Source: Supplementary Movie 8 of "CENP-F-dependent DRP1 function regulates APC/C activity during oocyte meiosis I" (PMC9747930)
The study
The authors work on mouse oocytes maturing in culture through the first meiotic division. They raise or remove DRP1, a protein best known for its part in mitochondrial fission, and test whether this affects the cell cycle.

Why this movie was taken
It is the raised-DRP1 condition of a pair; a control oocyte is filmed separately. A single living oocyte (B6D2 F1 mouse) was injected with Drp1 mRNA, to overexpress DRP1, and with mCherry-Securin mRNA. Red is mCherry-Securin, a fluorescent version of securin, a cell cycle protein; its brightness in the whole oocyte reports how much tagged securin is present. There is no DNA, spindle or membrane marker. One panel, confocal live imaging with a ×40 objective. The printed clock gives hours:minutes after nuclear envelope breakdown and runs from 00:00 to 10:15. No scale bar is visible in the frames shown. The exact stage of Drp1 mRNA injection for this movie is not stated.

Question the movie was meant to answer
How does the securin signal behave over time in an oocyte with extra DRP1?

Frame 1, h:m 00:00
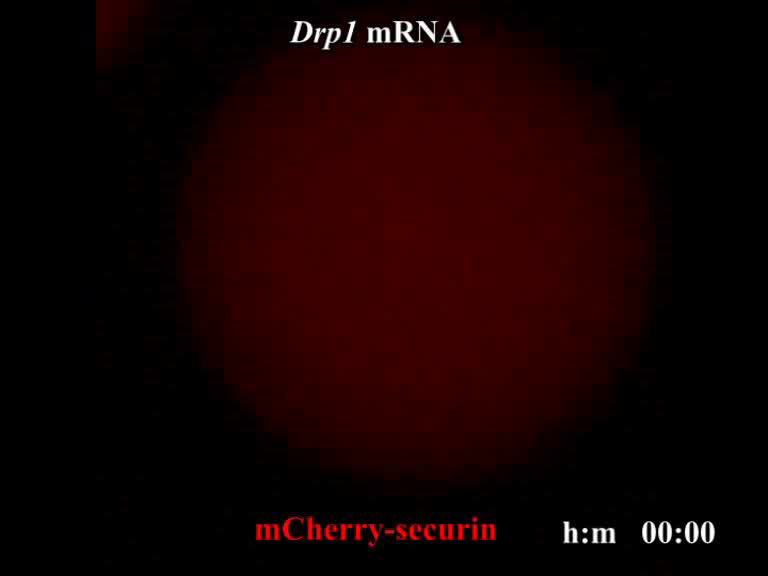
The oocyte has just resumed meiosis I: by the printed clock its nuclear envelope has broken down, and Cdk1–cyclin B should now be driving spindle assembly, which this movie cannot show. In mouse oocytes generally, securin holds separase inactive, so cohesin keeps homologous chromosomes paired for hours while the spindle forms and kinetochores attach. The APC/C then tags securin and cyclin B for proteasomal destruction. In these cells that loss begins in prometaphase, while the spindle checkpoint is still signalling, and more than two hours before separase becomes active (PMC8280194). Once enough securin and cyclin B are gone, separase cuts cohesin along the chromosome arms, homologues part and a polar body is extruded. Tagged securin therefore acts as a readout of the balance between translation of the injected mRNA and APC/C-driven destruction.

Extra DRP1 tests whether a protein best known for dividing mitochondria can shift that balance, either directly or through altered mitochondria, energy supply or spindle attachment.

At this moment the oocyte holds a low but detectable pool of mCherry-securin, spread almost evenly through a single round cell with no obvious nuclear concentration, as expected once nucleus and cytoplasm have mixed. The faint signal probably reflects early accumulation from the mRNA, though early APC/C activity could also be holding it down. One time point cannot separate these; the direction of change will.

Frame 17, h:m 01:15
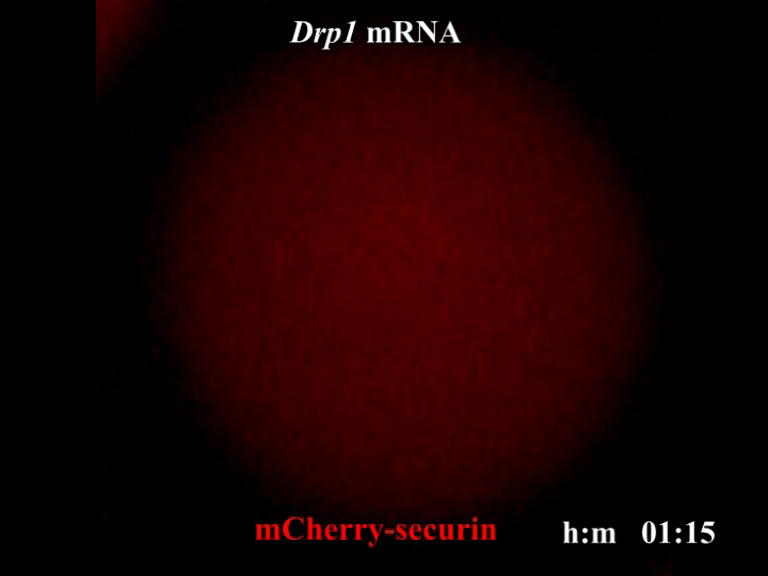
The oocyte is now making tagged securin faster than it destroys it: the mCherry-securin signal rises modestly but steadily across the whole cell over these 75 minutes, with no dip. Ribosomes are probably still translating the injected mRNA while APC/C activity toward securin stays low. This weakens the idea that early APC/C activity was keeping the pool down, although slow turnover could continue beneath the rise, and maturation of already-made mCherry could add to it.

In normal mouse oocytes this is also the expected direction so soon after envelope breakdown, when the spindle is still forming and the checkpoint restrains APC/C–Cdc20. A growing securin pool would keep separase inhibited and homologues joined. So extra DRP1 has neither blocked accumulation of the reporter nor triggered early net securin loss, but whether it alters the rate needs the control. A neighbouring cell at the edge also brightens, so a small contribution from focus or position cannot be excluded.

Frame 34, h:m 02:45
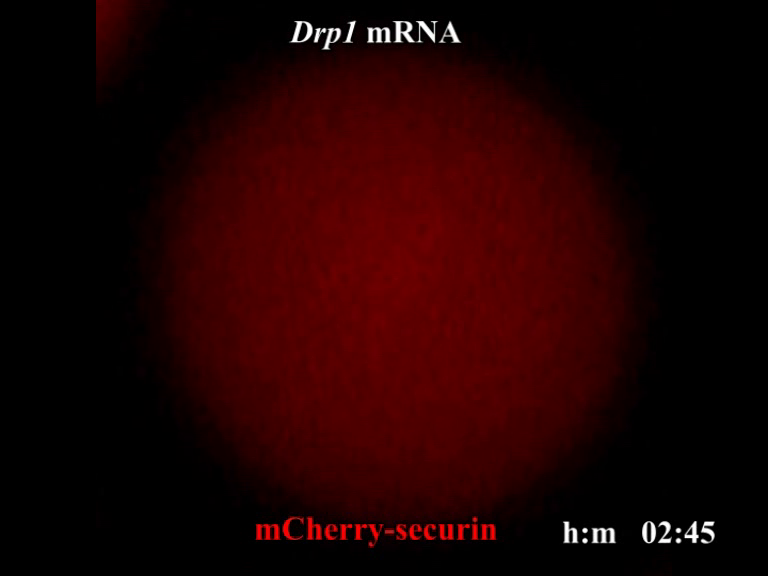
The oocyte is still building up tagged securin, and APC/C-driven loss has not overtaken synthesis almost three hours after envelope breakdown. The mCherry-securin signal changes little until about 01:45, then climbs throughout the cytoplasm to about one and a half times its starting level. The early lull is probably not a cell cycle event, because the paired control oocyte, filmed separately, lulls at the same time and reaches about the same level.

The neighbouring cell brightens much less over this interval, so a shared focus or illumination drift is a weaker explanation for the rise than it was earlier.

In normal mouse oocytes at this stage, the spindle is still becoming bipolar and kinetochore attachments are immature, so the checkpoint restrains APC/C–Cdc20. The same brake probably operates here, leaving separase inhibited. The oocyte also stays single and round, with no polar body visible. Extra DRP1 has therefore not caused premature net securin destruction, and accumulation so far matches the control; whether it affects the later fall remains open.

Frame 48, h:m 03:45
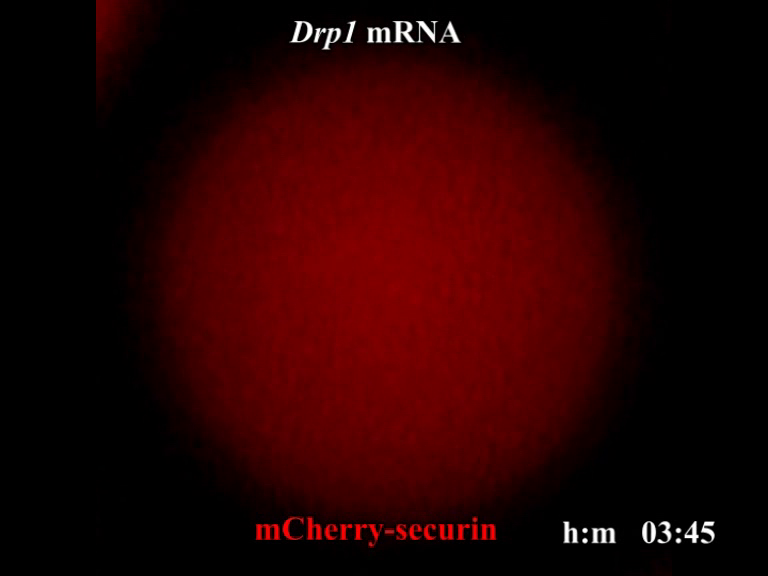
The oocyte keeps adding to its tagged securin pool, and this is one of the fastest hours so far. The mCherry-securin signal climbs by more than a quarter across the whole cytoplasm, with no dip, and reaches its highest level so far at 03:45. The paired control oocyte gains at nearly the same pace.

Synthesis therefore still outpaces destruction. This implies that the oocyte with extra DRP1 has enough ATP and working ribosomes to keep translating the injected mRNA; any mitochondrial effect, which the movie cannot show, has not shut protein production down.

In normal mouse oocytes at this stage, the spindle is usually bipolar or becoming so, but many kinetochore attachments still need correcting, so rising securin is still expected. The checkpoint probably continues to limit APC/C–Cdc20 here. The oocyte remains round with no visible polar body, consistent with separase still being inhibited. An effect of DRP1 on the timing of securin loss cannot be judged yet, because net loss has not begun.

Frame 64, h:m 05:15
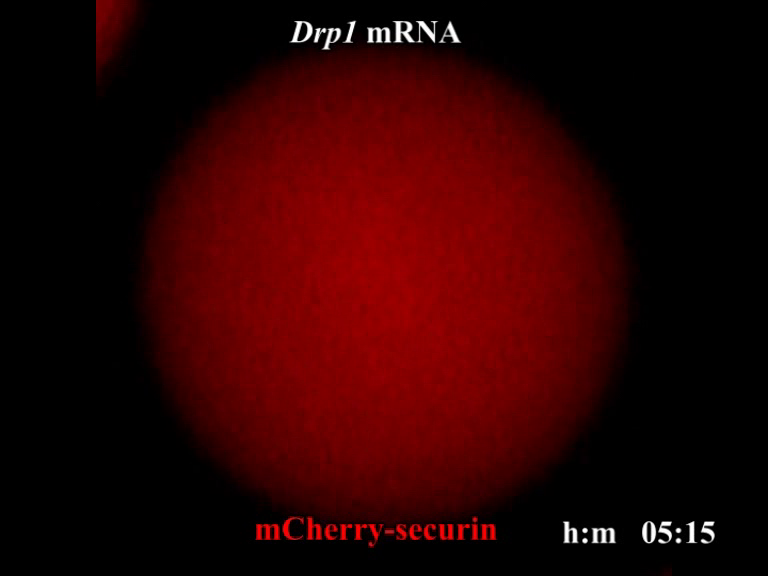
The oocyte is still accumulating tagged securin more than five hours after envelope breakdown, so net destruction has not begun. The mCherry-securin signal gains little until about 04:15, then rises through the cytoplasm to its highest level so far at 05:15, up by about a sixth over the interval. The cell edge sharpens abruptly at 04:00, suggesting a focus shift, but the later rise comes after that step and is probably real.

The lull is unlikely to be a change in synthesis or APC/C activity, because it coincides with the focus shift and the paired control oocyte pauses at the same time. The control also holds almost the same level at 05:15, so accumulation is not visibly altered by extra DRP1. In normal mouse oocytes, the spindle is usually bipolar by now and kinetochore attachments are maturing; securin loss often starts over the next few hours. Here the checkpoint probably still restrains APC/C–Cdc20, and the single round cell with no visible polar body fits inhibited separase. Continued accumulation is therefore not yet evidence of a DRP1-induced delay. The coming hours matter most: a sustained fall would show APC/C-driven loss overtaking synthesis, whereas a persistently high pool would suggest arrest.

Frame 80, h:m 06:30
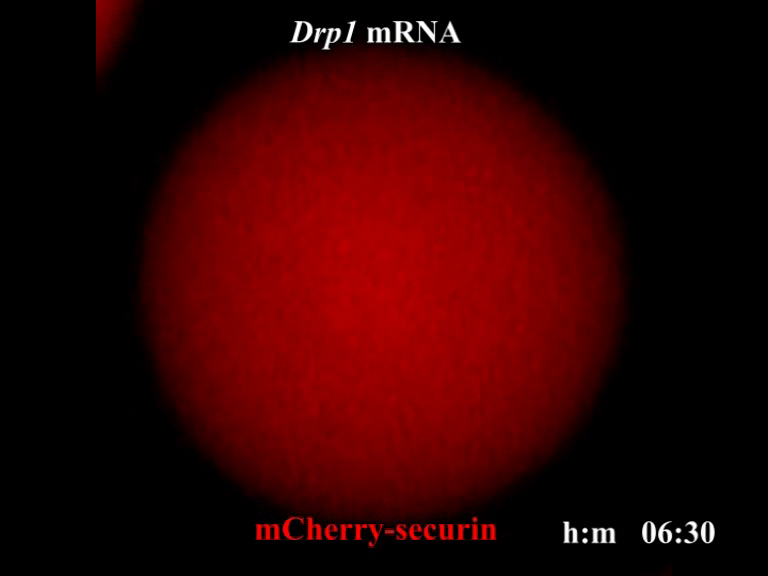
The oocyte is still making tagged securin faster than it destroys it six and a half hours after envelope breakdown, so APC/C activity has not tipped the balance toward net loss. The mCherry-securin signal rises step by step throughout the cytoplasm, by about 15% over the interval, with no plateau. The sliver of neighbouring cell brightens only slightly, so a shared illumination change is unlikely to explain the whole rise.

In many normal mouse oocytes, securin destruction is beginning or near at this stage, starting while checkpoint signalling is still detectable (PMC8280194). The paired control oocyte has just levelled off at a similar height, whereas this one is still climbing. Continued accumulation is therefore more informative than before and raises the possibility of delayed APC/C activation, but individual oocytes vary and the difference is still small. If there is a delay, extra DRP1 could be prolonging checkpoint signalling or limiting APC/C more directly; excess tagged securin might itself occupy the APC/C and slow anaphase. The cell remains round with no visible polar body, consistent with separase still being inhibited.

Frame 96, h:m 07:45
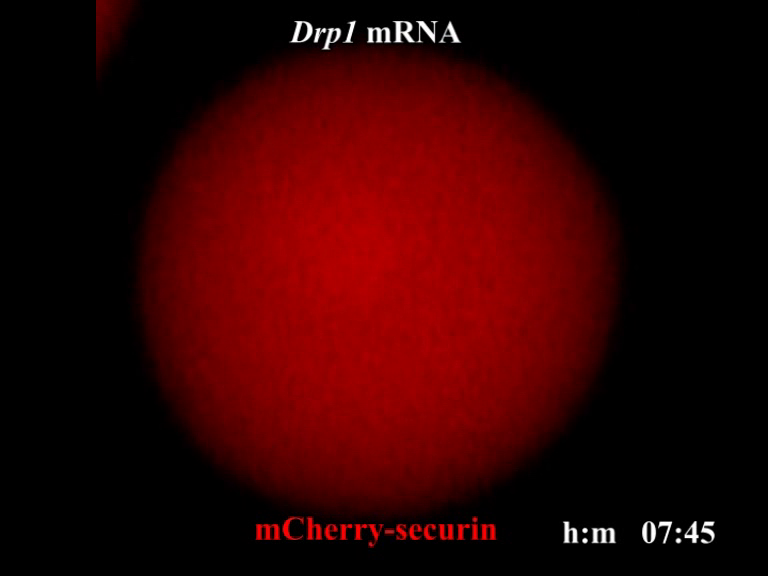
The oocyte's long securin climb ends here, as destruction begins to match and then slightly exceed synthesis. The mCherry-securin signal peaks at about 07:00–07:30, near 2.8 times its starting level, then slips by about 6% by 07:45. This could be the first sign of APC/C-driven loss overtaking translation, though fading translation or bleaching could flatten the curve too. The neighbouring cell starts to dim earlier, while this oocyte is still rising, and has lost about 40% by 07:45, so a shared illumination change is unlikely; it may be losing its own securin or shifting position.

Securin is also redistributing slightly. A faint zone, less than a tenth brighter than the surrounding cytoplasm, starts to move away from the cell centre after about 07:00. In other work securin is enriched on the meiosis I spindle (PMC8358270), so this is probably the spindle region moving off-centre, although no spindle marker confirms it.

The paired control oocyte has already lost more than a third of its peak by 07:45, so this oocyte's large remaining pool makes delayed or weak destruction plausible. No polar body is visible, but one could lie outside this plane. A sustained, steepening fall would point to APC/C activation; a level signal would favour a prolonged block.

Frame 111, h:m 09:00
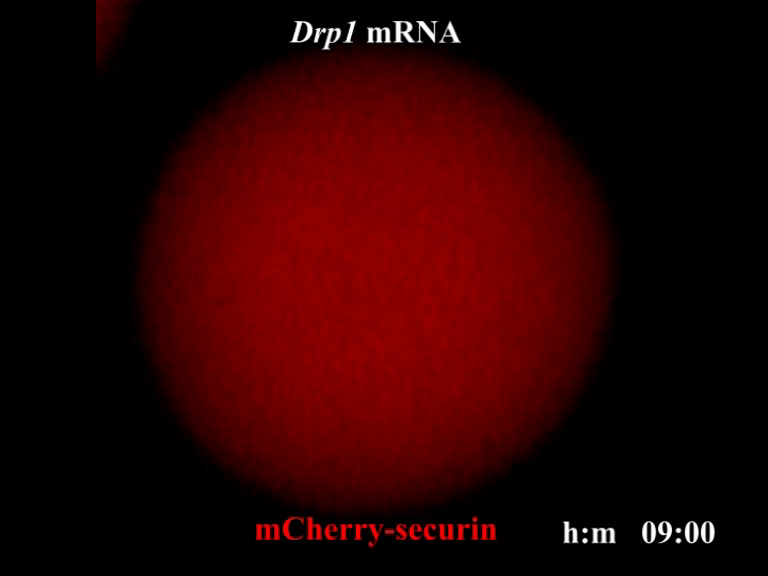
The oocyte has now tipped into net loss of tagged securin, so the slight slip at 07:45 was the start of a sustained fall. The mCherry-securin signal declines at a fairly steady pace throughout the cytoplasm, by about 16% over the interval, and roughly four-fifths of the peak remains at 09:00.

Fading translation alone would only level the signal; a fall needs destruction or bleaching. APC/C-driven loss is the likely cause, though the movie has no stable reference to prove it. The neighbouring cell, which began dimming earlier, is now below half its peak, so the two cells are not simply following one imaging change.

The faint securin-rich zone, probably the spindle region, moves further out to about 0.4 of the cell radius by 08:30–08:45 and is no longer distinct by 09:00. In other work spindle securin is lost faster than cytoplasmic securin (PMC8358270), which could explain this, but the zone may also have left the focal plane. The movement suggests that the spindle can still migrate in this oocyte.

In normal mouse oocytes, securin typically falls steeply over two to three hours before anaphase (PMC8358270), and the paired control has dropped almost to its starting level by 09:00. This shallow decline suggests weak or only partly released APC/C, perhaps with continued synthesis offsetting destruction. The remaining securin could still inhibit separase. The earlier idea of a complete block is weakened; delayed or inefficient activation remains plausible.

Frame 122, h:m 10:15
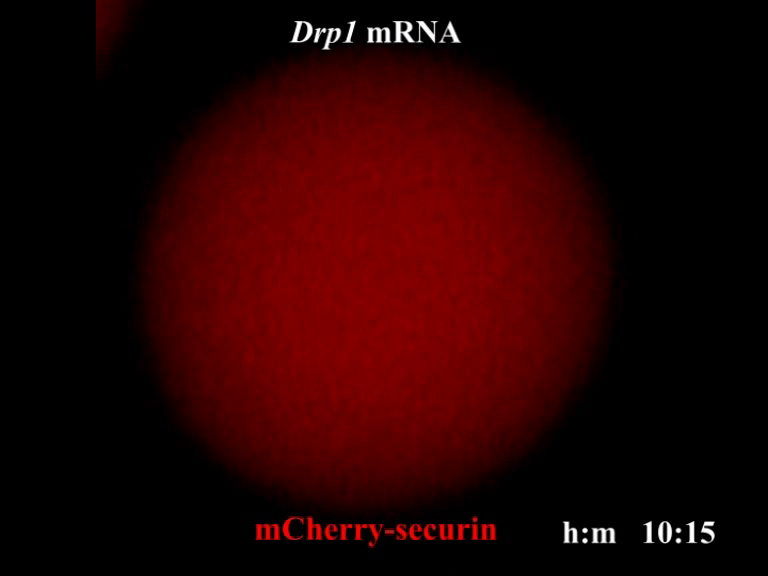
The oocyte ends the movie still losing tagged securin only slowly, with no switch to rapid destruction. The mCherry-securin signal dims by about 8% throughout the cytoplasm over these 75 minutes, slower than in the previous interval. At 10:15 it is still about three-quarters of its peak and twice its starting level.

Full APC/C–Cdc20 activation normally feeds forward: cyclin B and securin fall together, Cdk1 activity drops and the cell commits to anaphase. The missing steep phase weakens my earlier idea of delayed activation and favours a sustained metaphase I-like block. Slow checkpoint leakage, basal turnover as translation fades, or bleaching could each explain the drift.

The paired control oocyte has been near its starting level since about 08:45, after losing more than half of its peak in about two hours. The remaining securin here probably keeps separase inhibited. The absence of a visible polar body adds little, because the control shows none in its plane either after clearing its securin. Overall, this oocyte with extra DRP1 accumulates securin for about seven hours, much as the control does, and then fails to clear it. Whether DRP1 acts through persistent checkpoint signalling, mitochondria or the APC/C itself cannot be seen here, and one oocyte of each kind cannot prove that DRP1 is the cause.

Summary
Tagged securin reports the balance between translation of injected mRNA and destruction by the APC/C. In mouse oocytes generally, securin and cyclin B destruction starts in prometaphase, before the checkpoint is fully off, and runs for two to three hours before separase is released (PMC8280194, PMC8358270). Separase then cuts cohesin, homologues part and a polar body forms.

This oocyte with extra DRP1 starts at envelope breakdown (00:00) with a small, evenly spread securin pool. It accumulates securin through 02:45 and 05:15 to a broad peak at about 07:00–07:30, near 2.8 times the starting level, so synthesis exceeds destruction for about seven hours. The paired control oocyte climbs almost identically to about 06:15. Here the signal slips by 07:45, declines steadily to 09:00 and then more slowly; at 10:15 about three-quarters of the peak remains. While it declines, a faint securin-rich zone, probably the spindle region, moves off-centre and is no longer distinct by 09:00. The simplest reading is a failed or strongly delayed exit from metaphase I, but spindle, chromosomes, checkpoint, cyclin B and separase activity were not seen, and a polar body could lie outside the plane.

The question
With extra DRP1, securin rises for about seven hours, plateaus, then falls slowly and incompletely. The movie answers the descriptive question clearly for this one oocyte: the 00:00, 02:45, 05:15 and 06:30 frames show the rise, the signal peaks soon after, and the 10:15 frame shows modest loss with much of the pool retained. The paired control peaks at about 06:15–06:30 and falls by more than half, almost to its starting level, by 08:45. The contrast lies in the fall, not in the accumulation. Another control oocyte from the study starts its steep fall only after about 08:00, so a late onset alone would mean little; the missing steep phase is the stronger sign. The shallow decline fits weak APC/C activity, but bleaching or basal turnover with fading translation could contribute. One oocyte per condition cannot show that DRP1 is responsible, nor whether it acts through the checkpoint, the APC/C or mitochondria.

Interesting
First, the late decline is gradual rather than switch-like. It could reflect checkpoint leakage or basal turnover. I am fairly sure of the decline, but unsure of its cause. The neighbouring cell dims earlier and more deeply while this oocyte is still rising, so a shared imaging change is unlikely; if that cell also received Drp1 mRNA, which is not stated, the response would vary between oocytes. Proteasome inhibition, a non-degradable securin and a checkpoint (Mps1) inhibitor, with a stable fluorescent reference, would separate the causes.

Second, the oocyte accumulates reporter at nearly the control's pace, so extra DRP1 probably does not cause an early energy collapse severe enough to limit translation. Confidence is moderate; mCherry maturation adds to the rise, and smaller ATP deficits could still matter. An ATP sensor alongside a stable translation reporter would test this.

Third, a zone holding slightly more securin than the cytoplasm around it moves from near the centre to about 0.4 of the cell radius between about 07:00 and 08:45, then disappears. Securin is known to be enriched on the meiosis I spindle and lost faster there (PMC8358270), so the spindle may still migrate, and lose its local securin, while the cytoplasmic pool persists. Confidence is high for the movement, lower for its identity, and low for local loss because the zone may have left the plane. Imaging tubulin and chromosomes with securin through the whole volume would test it.

